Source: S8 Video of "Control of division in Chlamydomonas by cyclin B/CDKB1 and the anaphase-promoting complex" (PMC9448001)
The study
The authors film single living Chlamydomonas cells, wild type and temperature-sensitive cell cycle mutants, to ask how cyclin B, its partner kinase and the anaphase-promoting complex (APC, a ubiquitin ligase) act in division. Wild-type cells grow large, then divide several times in quick succession inside the mother cell wall.

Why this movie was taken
It shows cdc20-1 cells, which carry a temperature-sensitive mutation in CDC20, an activator of the APC. The paper describes them as imaged at restrictive temperature (about 33 °C for this method). Left: brightfield. Right: EB1-mNeonGreen (yellow), which binds the growing plus ends of microtubules, and chloroplast autofluorescence (blue). In interphase, EB1 is known to mark one or two spots at the cell anterior and moving cortical comets. Single focal plane, one frame every 3 min; the printed clock runs from about 4 h 12 min to 11 h 12 min. The blank upper area carries no data; axis numbers appear to be pixels. No scale bar.

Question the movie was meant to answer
What happens to EB1-marked microtubule structures and to cell shape over time when CDC20 is inactivated?

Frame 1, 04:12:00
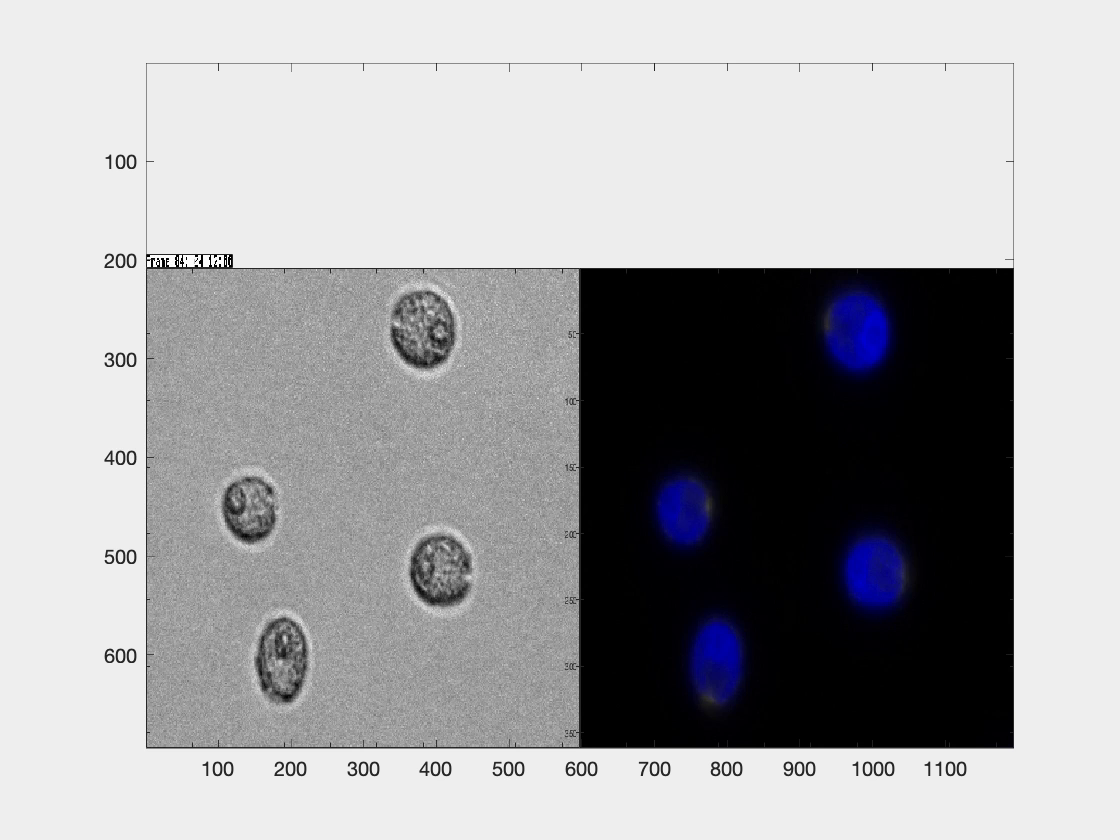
These four Chlamydomonas cells are still in interphase, growing before their first division. Each has one cup-shaped chloroplast, seen by its autofluorescence, with a pyrenoid (the carbon-fixing body) in its thick posterior base; brightfield shows a ring-like body, probably the pyrenoid, most clearly in two cells. The nucleus normally sits in the mouth of the cup, and the basal bodies at the anterior organise the microtubules. EB1 fits that layout: it is faint and concentrated at one edge of each cell, where chlorophyll signal is weaker, and opposite the pyrenoid where that can be made out. This is the interphase anterior focus, and no cell shows a spindle-like EB1 structure or a cleavage furrow. Individual comets cannot be resolved here.

In a normal division, microtubules reorganise into a spindle, and after chromosome separation into arrays that accompany cleavage, with rounds repeating inside the mother wall. In other eukaryotes, CDC20 lets the APC mark securin and cyclin B for destruction, triggering anaphase and mitotic exit. The movie asks whether cells lacking CDC20 function can enter mitosis, how long their mitotic microtubules persist, and whether they can still cleave. The rounded outlines, broken only by a small pale gap beside the right cell's EB1 focus, suggest that any block has not yet taken effect, as expected if CDC20 is needed only once mitosis begins.

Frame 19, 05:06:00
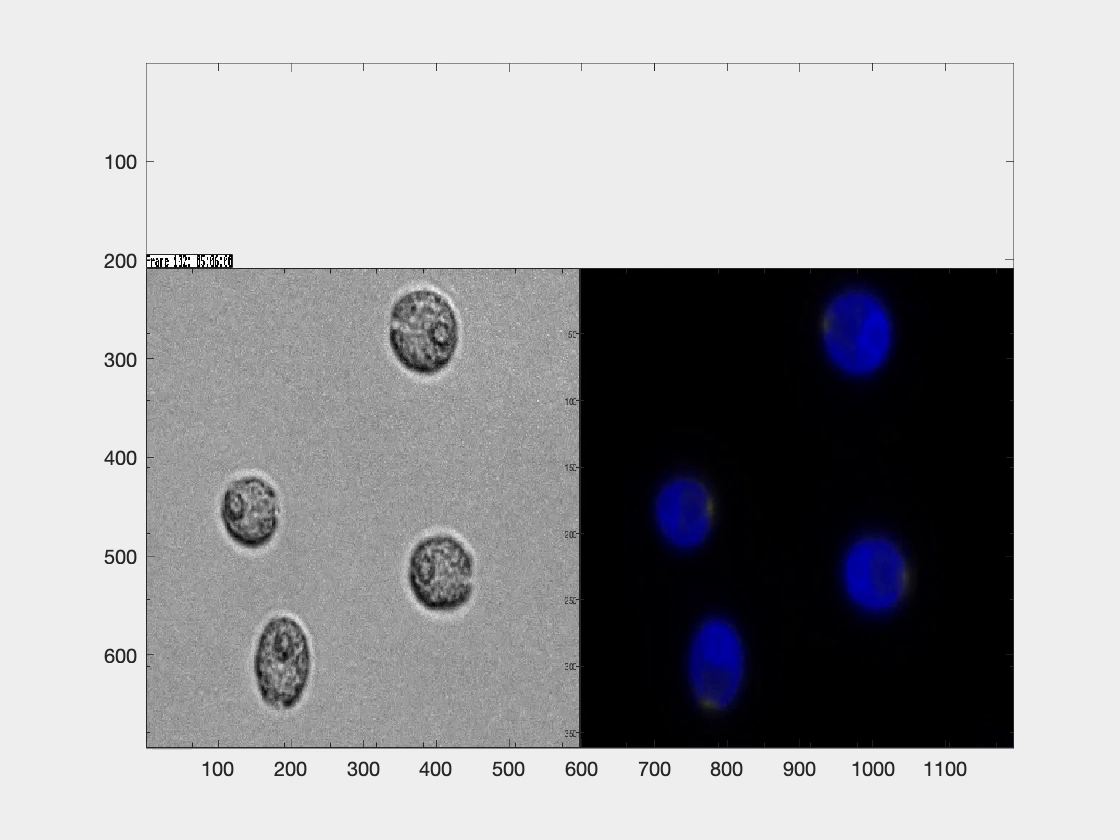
The cells remain in interphase and are still enlarging slightly, most clearly the elongated cell, which has lengthened by a few percent. EB1 stays at the same anterior edge in all four for the whole 54 minutes, with no spindle-like structure. Their microtubules are therefore probably still organised from the basal bodies. The ring-like body, probably the pyrenoid, is now clear in the right-hand cell too, so all four show it opposite the EB1 pole, which strengthens the anterior-posterior reading.

The small pale gap in the right-hand cell's outline, beside its EB1 focus, does not deepen into a furrow and probably reflects anterior structure, such as the flagellar base, though brightfield cannot settle this.

Continued growth with stable polarity fits CDC20 being dispensable before mitosis, but without a permissive-temperature control it cannot prove it.

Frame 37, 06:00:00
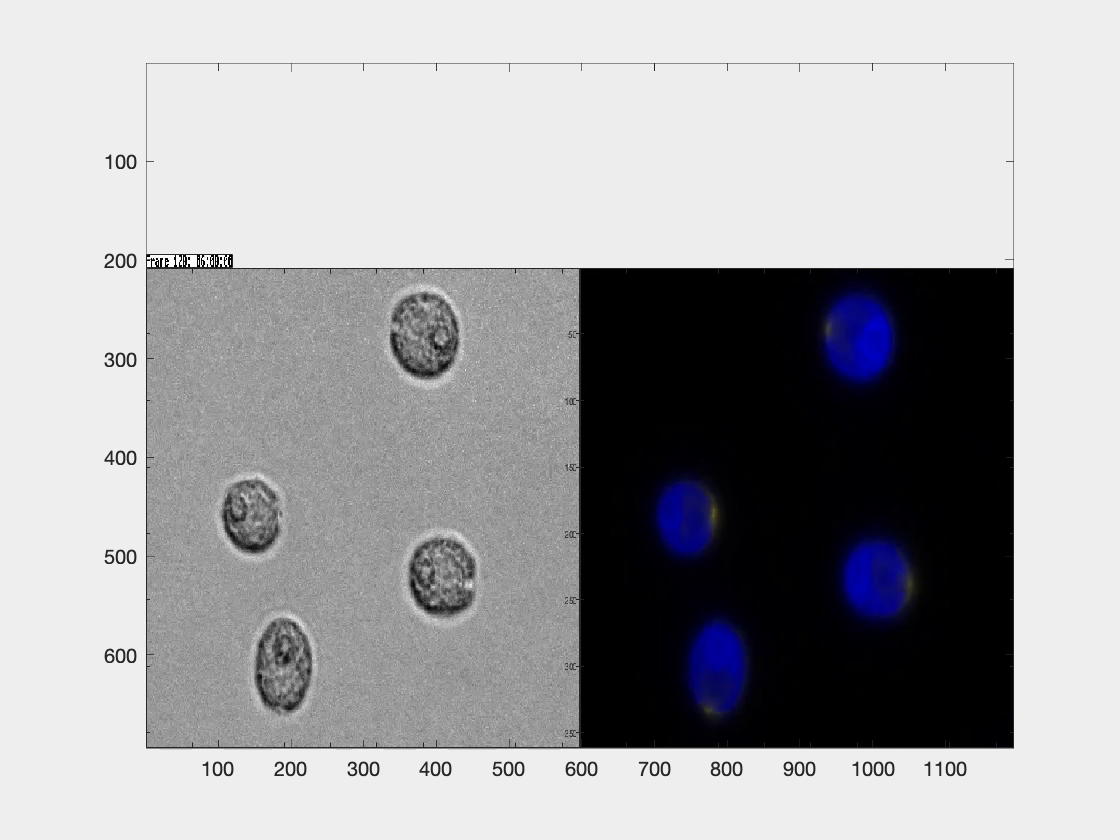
The four cells are still growing in interphase, and none has entered mitosis. Each is a few percent larger, the pyrenoid-like bodies keep their posterior position, and EB1 stays at the anterior edge with no spindle-like structure inside. The anterior EB1 signal brightens gradually in all four after about 05:15, its peak rising by roughly a third to a half by 06:00, and in the left and right cells it forms a short arc along the edge. The rise is larger than the frame-to-frame flicker and chlorophyll signal changes much less, so EB1 protein or the number of growing plus ends near the basal bodies is probably increasing. Nothing yet shows that this is a step toward mitosis.

The right cell's anterior gap now holds a persistent bright, refractile spot, and the left and top cells have fainter pale spots beside their EB1 foci. Their shared position supports an anterior structure, perhaps at the flagellar base. No furrow grows inward from any of them, so CDC20's mitotic role remains untested here.

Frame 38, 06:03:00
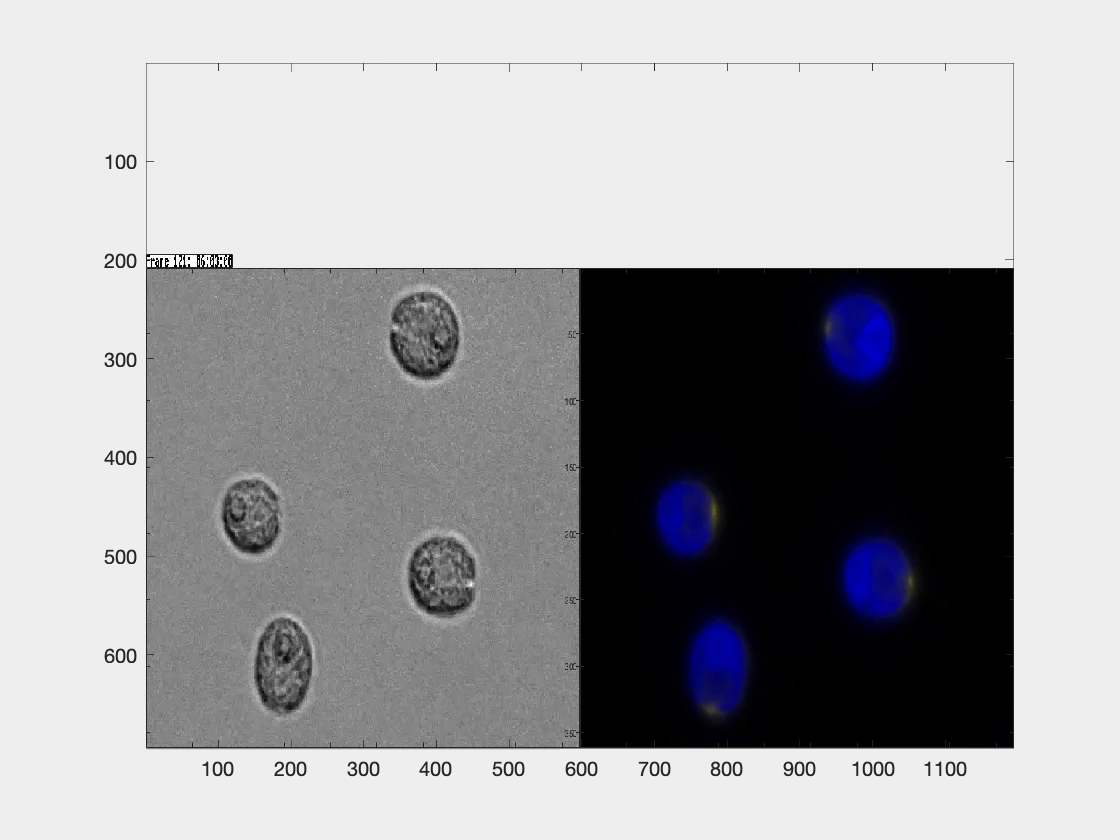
All four cells remain in interphase, and nothing about their division state changes in these three minutes. EB1 stays at the same anterior edge in each cell, with no spindle-like structure, and no cell changes size or begins a furrow. The basal-body region therefore probably still organises the microtubules, and loss of CDC20 function has had no visible consequence yet.

The small differences are in brightfield. The top cell's pale anterior spot, beside its EB1 focus, is brighter, while its pyrenoid-like ring is less distinct; the right cell's refractile spot is also more compact. Internal contents shifting through a single focal plane could explain this, and brightfield illumination also changed between the frames, so I would not read it as remodelling. The right cell's paler interior, between the pyrenoid-like body and the anterior, fits the mouth of the chloroplast cup, where the nucleus probably lies, but no nuclear marker confirms that.

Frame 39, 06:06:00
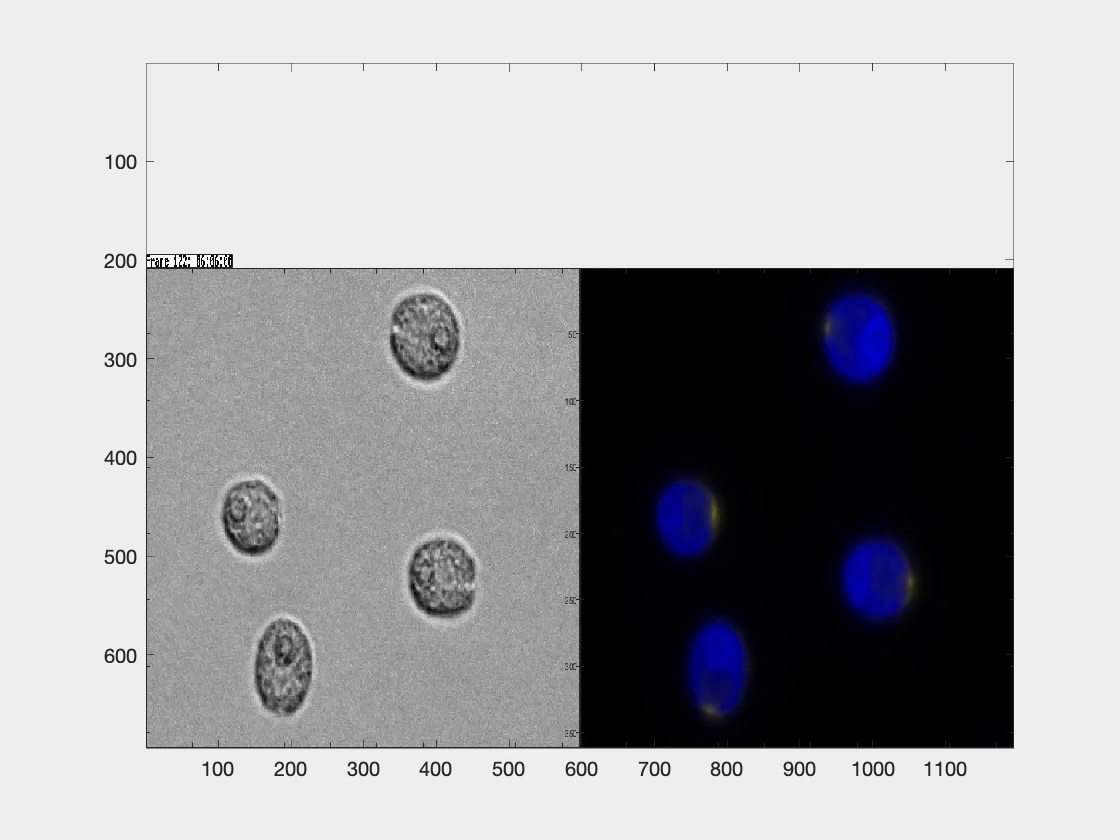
All four cells are still in interphase, with no visible step toward mitosis in these three minutes. EB1 stays at the anterior edge of each cell with no spindle-like structure inside, and no cell changes size or starts a furrow. Loss of CDC20 function still has no visible effect, as expected if the protein is needed only once mitosis begins.

The top cell's pyrenoid-like ring is distinct again at the posterior, opposite EB1. Its blurring at 06:03 was therefore probably a passing shift in focus or contents, not pyrenoid disassembly. The right cell's refractile spot has dimmed and spread, exposing the pale gap in its outline again. This reversal within minutes, with no inward growth, argues against early cleavage and fits a fixed anterior feature drifting through the focal plane. The elongated cell may have a similar faint pale spot at its EB1 pole, but it is too weak to be sure.

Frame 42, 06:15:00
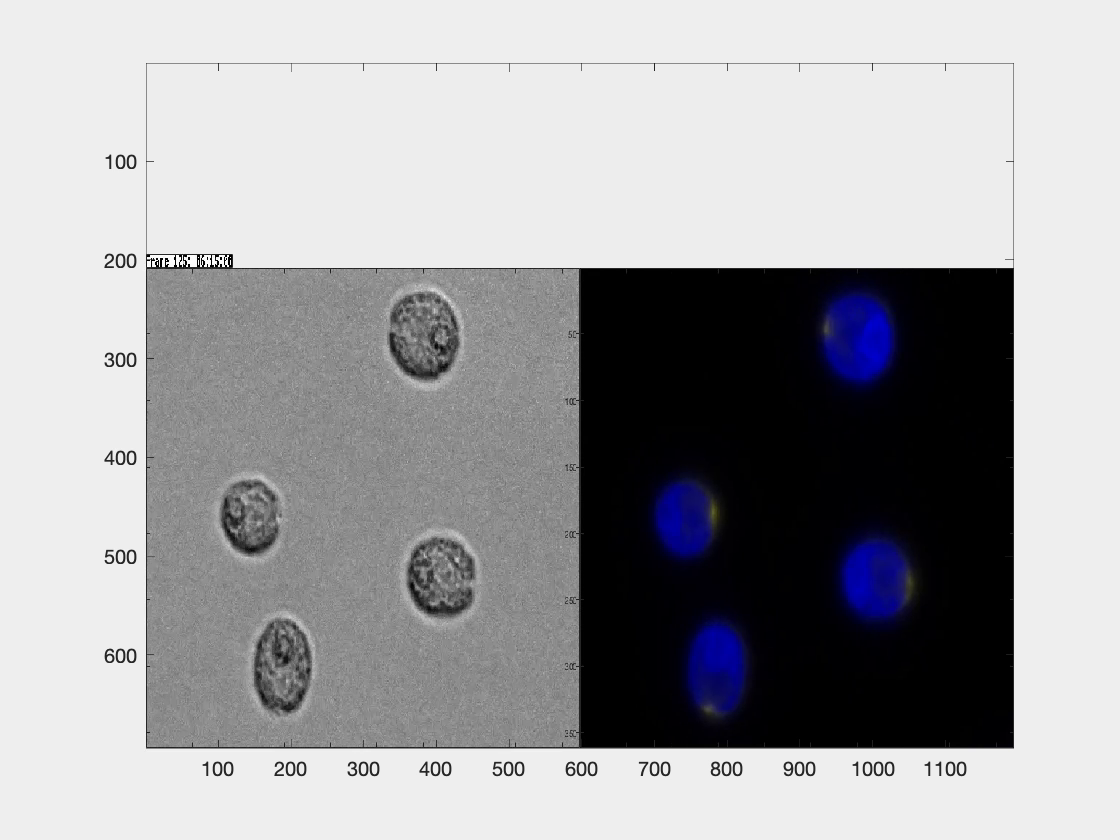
All four cells are still in interphase, and nine more minutes at restrictive temperature bring no visible step toward mitosis. EB1 remains an arc or spot at the anterior edge of each cell, with small brightness differences no larger than its usual flicker and no spindle-like structure inside. The microtubules are therefore probably still organised from the basal-body region, and the cells have yet to reach the stage where CDC20 should matter.

The elongated cell now shows its interior layout more clearly: pale lines diverge from below the pyrenoid-like body toward the EB1 pole and border a region where chlorophyll signal is weaker. These are probably the inner edges of the chloroplast cup, coming into focus rather than newly formed. The right cell's anterior refractile spot brightened into a short streak and then faded, without its gap deepening. That again fits a fixed anterior feature moving through focus better than a furrow.

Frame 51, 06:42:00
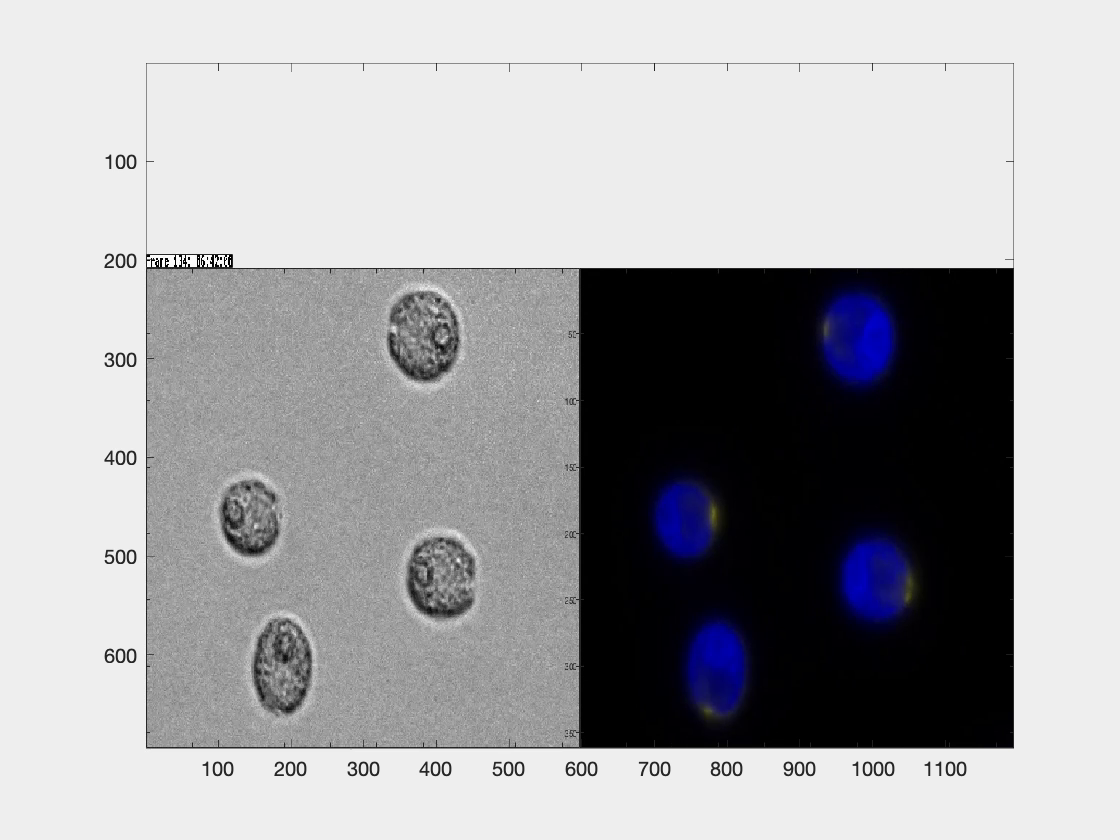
All four cells are still in interphase, and a further 27 minutes bring no spindle-like EB1 structure or furrow, although each cell's area grows by roughly 4–6%. EB1 keeps its spot or arc at each anterior edge, so the basal-body region probably still organises the microtubules. That signal goes on brightening slowly, by nearly a fifth at its peak in the left and right cells and by less in the other two, which continues the rise in EB1 protein or growing ends seen earlier. The mitotic role of CDC20 remains untested.

The chloroplast cups open toward EB1 more plainly now: chlorophyll signal is weaker over the anterior part of the top, right and elongated cells, and faint EB1 haze lies over this region in the top and right cells. This is probably the cup mouth with its cytoplasm and nucleus, seen better as cell contents or focus shift, though slow enlargement of that space is possible. Diffuse EB1 there need not mean new microtubules.

The right cell's refractile spot brightens and fades again while its gap stays shallow, and the elongated cell's diverging lines sharpen and then blur. Both fit existing structures moving through focus rather than cleavage or remodelling.

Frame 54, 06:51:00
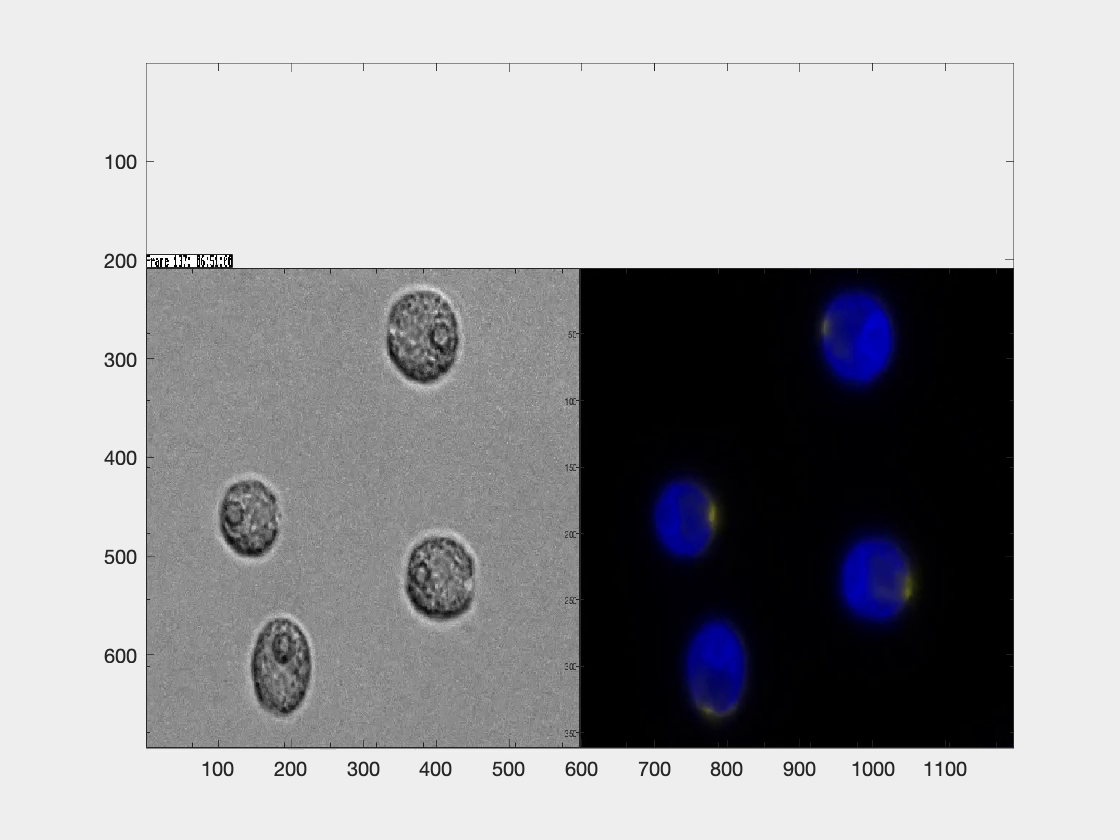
All four cells are still in interphase, and these nine minutes bring no spindle-like EB1 structure, furrow or measurable growth. EB1 stays at each anterior edge and keeps brightening: the right cell's focus becomes more compact and about 15% brighter at its peak, more than its usual flicker, and the elongated cell's EB1 spreads a little along the edge. Growing plus ends or EB1 protein are probably still accumulating near the basal bodies, without any change of layout. The left cell's chlorophyll signal now also weakens toward EB1, so the cup mouth is visible in all four cells and their interphase polarity is intact.

The right cell's anterior gap brightens, opens into a pale notch, and then holds a small, rounded pale body just inside the edge. I earlier favoured a fixed feature drifting through focus, but a contractile vacuole is at least as plausible. Chlamydomonas normally has two near the flagellar base, which fill and expel water in well under a minute, so three-minute sampling would catch them at arbitrary stages. Either way, the reversals argue against cleavage.

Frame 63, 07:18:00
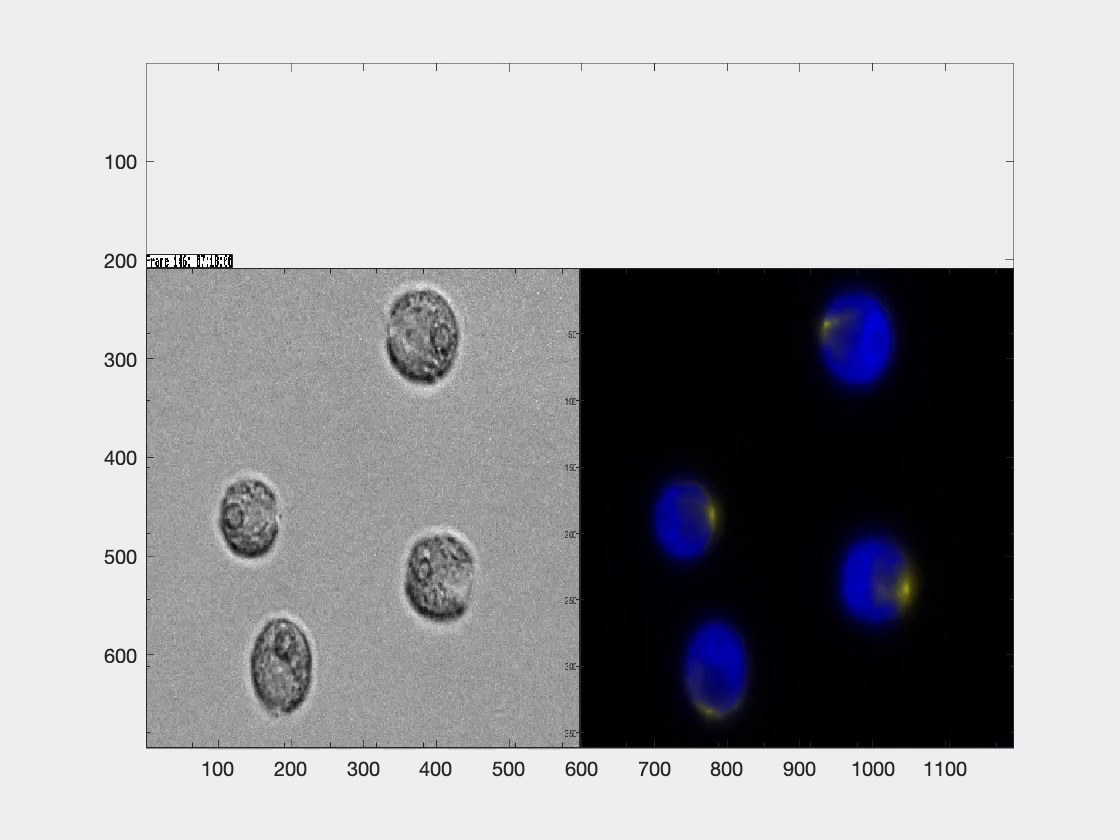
The top and right cells are beginning to reorganise their anterior microtubules, the first change in EB1's layout here rather than only in its brightness. From about 07:00 in the right cell and 07:06 in the top one, EB1 extends inward from the anterior focus as a faint streak beside the cup mouth. By 07:18 the top cell keeps a spot with a streak, while the right cell has a brighter, broader focus with haze behind it, and its total EB1 signal has about doubled since 06:51. More plus ends are probably growing inward from the basal-body region, perhaps in preparation for mitosis, though a focus shift could contribute. Neither cell has a recognisable bipolar spindle.

The right cell's anterior cytoplasm also clears into a broad pale zone, too wide for a contractile vacuole alone; the nucleus or its surroundings may be repositioning. The top cell briefly shows a thin line running inward from its anterior edge, but it does not persist as a furrow. The left and elongated cells keep their interphase EB1 pattern, so the four are not synchronous.

